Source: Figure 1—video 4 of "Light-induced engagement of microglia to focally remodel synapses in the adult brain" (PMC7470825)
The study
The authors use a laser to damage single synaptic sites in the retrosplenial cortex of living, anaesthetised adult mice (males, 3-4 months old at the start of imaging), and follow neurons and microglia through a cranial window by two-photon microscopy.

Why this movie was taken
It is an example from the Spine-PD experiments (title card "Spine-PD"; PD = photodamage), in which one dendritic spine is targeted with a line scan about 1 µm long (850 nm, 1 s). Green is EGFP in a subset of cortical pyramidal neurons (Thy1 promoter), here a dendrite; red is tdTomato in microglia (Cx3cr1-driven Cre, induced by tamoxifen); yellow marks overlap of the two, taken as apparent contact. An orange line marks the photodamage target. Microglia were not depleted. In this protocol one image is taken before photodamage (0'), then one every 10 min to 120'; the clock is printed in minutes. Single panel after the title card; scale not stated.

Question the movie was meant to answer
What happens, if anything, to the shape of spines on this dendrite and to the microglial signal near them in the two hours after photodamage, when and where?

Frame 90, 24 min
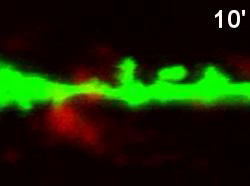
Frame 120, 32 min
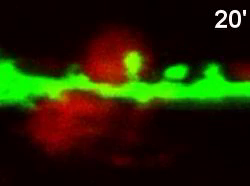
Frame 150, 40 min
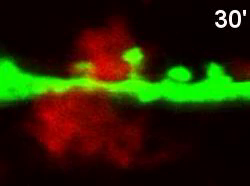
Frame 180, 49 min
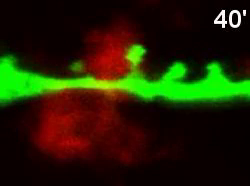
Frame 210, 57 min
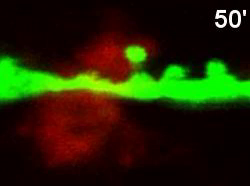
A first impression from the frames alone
An unhit spine stretches while microglia lie against it, dims to a stalk, then is followed by a short, thick protrusion at nearly the same site. Seen: at 10' the tip is about as far from the shaft as at 0'. It extends by 20', when the rounded tdTomato mass arrives and overlaps the head, and stays long to 60'. At 70' only a dim slanted stalk remains. From 80' a shorter, thick protrusion stands at the site as tdTomato fades. Its position shifts toward the injury late in the movie. The middle and stubby spines, without overlap, do not stretch, and they stay sharp at 70', so a whole-field focus loss is unlikely. Known: spines lengthen during microglial contact in slice cultures (PMC5964317). Inference: the microglial mass may pull or mechanically load a bystander spine, which recoils when released. Alternatives are injury-driven actin growth and collapse, replacement by a new spine, or tilt of the spine in depth.

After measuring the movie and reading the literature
Spared spine lengthens beside microglia, then loses its head
After a laser hit one synaptic spine, one unhit spine across the dendrite became about 1 micrometre longer while microglial signal lay beside it, then lost its bright head and was followed by a shorter stub, but four other unhit spines touched by microglia in other movies did not clearly lengthen.

What could not be tested comes first. No z-stack is available, so constant 3D length with a tilt is not excluded; no force is measured; and the depleted-brain movies have no closely matched bystander. The same measurement on other contacted, unhit spines came out against a general stretch: 0 of 4 clearly lengthened in three other movies with microglia. The claim is therefore about one spine.

In this movie the laser targets a spine on one side of the dendrite, and the nearest spine on the other side is not hit. There are 13 distinct images. The unhit spine stands 23 px above the shaft at 0' and 10', rises to 31 px at 20' and 35-36 px at 30'-40', and is 32-33 px to 60', a gain of up to about 1 µm. Red signal beside it jumps from 35 to 144 between 10' and 20', then fades. Two other spines with almost no red do not stretch. At 70' the bright head is missing and a dim stalk remains while the neighbours stay bright. A thick protrusion of 16-23 px follows.

Two details qualify the first reading. The whole spine, base included, shifts about 0.8 µm away from the wound and comes back, the head ending slightly nearer the wound. This fits tissue being displaced and does not favour a pull. But the next spine shifts nearly as far early on without lengthening, so displacement alone does not explain the stretch. Second, a bump appears under the neck by 50'-60' and becomes the later stub, which argues against simple recoil.

Other evidence is mixed. Video 1's target spine lengthens before it is lost, but it was itself targeted. Its contacted neighbour gains only about 2 px. Contacted spines in video 2 do not lengthen, and the one in video 5 shortens and later forms a head protrusion. None of 7 spines measured in two depleted movies shows a lasting stretch, which is compatible with a role for microglia but does not test it.

The source paper shows this very spine in Figure 1-supplement 2A and marks the 70' stalk as a head filopodium. Its own scheme draws a thin process above an intact head. Here the stalk ends below the former head and the head is not visible, so the label is doubtful in these pixels, though the authors had z-stacks. The parts read do not mention the stretch.

Stretching of a minority of contacted spines is known from slice cultures, 2 of 31. This is one in vivo, injury-linked case of that kind, with loss of the head added. One-minute z-stacks with a synaptic label would decide.

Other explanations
1. Spine actin growth driven by injury or contact signals, then collapse (about 30%). For: contacted spines lengthen in slices (PMC5964317); the head stays round as the neck thins. Against: does not explain the sideways shift of the base. Not excluded.
2. Change of tilt or depth of a spine of constant length (about 25%). For: stacks have 1 µm steps, it is not stated whether this movie is a projection or a slice, green is saturated; a tilt could add about 1 µm and hide the head at 70'. Against: the other spines stay sharp; the bump at the base is a separate shape change. Not excluded; z-stacks are not available to me.
3. Head filopodium, the authors' label at 70' (about 5% as the full account). For: the authors had z-stacks. Against: their scheme draws a thin process above an intact head, but here the stalk tip (y 55) is 8-9 px below the 60' head tip (y 46) and the bright head is gone (205 to 70). If the thick base bump is taken as the head, the label can stand.
Drift, focus loss, bleaching and red-to-green bleed as whole accounts: rejected by the two neighbouring spines and by the near-background green inside the red mass.

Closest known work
PMC5964317 (opened by keyword), nearest: in hippocampal slice cultures spine length rose just after microglial contact, whole-spine stretching in 2 of 31 contacted spines, head filopodia in 13 of 31. Same: a contacted spine lengthens, and only a minority do. Differs: slices, brief contacts (about 4 min), no injury; head loss after stretching is not described in the passages read. Left as new: one adult in vivo case beside a single-spine wound, followed by loss of the head.
PMC7470825 (source, opened): this spine, read as a head filopodium.
PMC5007295 (opened by keyword): contact induces new filopodia at P8-10, not stretching.
PMC3197572 (opened by keyword): laser-made microhemorrhage displaces dendrites, which relax from one day; much larger scale, spines not measured.
PMC4109015 (abstract only): activated microglia displace inhibitory terminals from cell bodies.

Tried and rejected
Tip-to-far-edge length was confounded by shaft thickness and crop limits; replaced by height above flanking shaft edges at three thresholds in this movie and one threshold in other movies. My first report said the spine leans and the shift is graded along the dendrite; a check showed the base moves as far as the head and the middle spine nearly as far early, so both statements are withdrawn. A check traces are noisy where spines are short or sit in clusters (video 1 right cluster is not used; fig3 video 1 'down 56' at 70' and fig3 video 2 'down 200' from 70' are edge errors). Volume not measured: green is saturated. Six literature searches found no report of bystander spine stretching after single-spine photodamage.

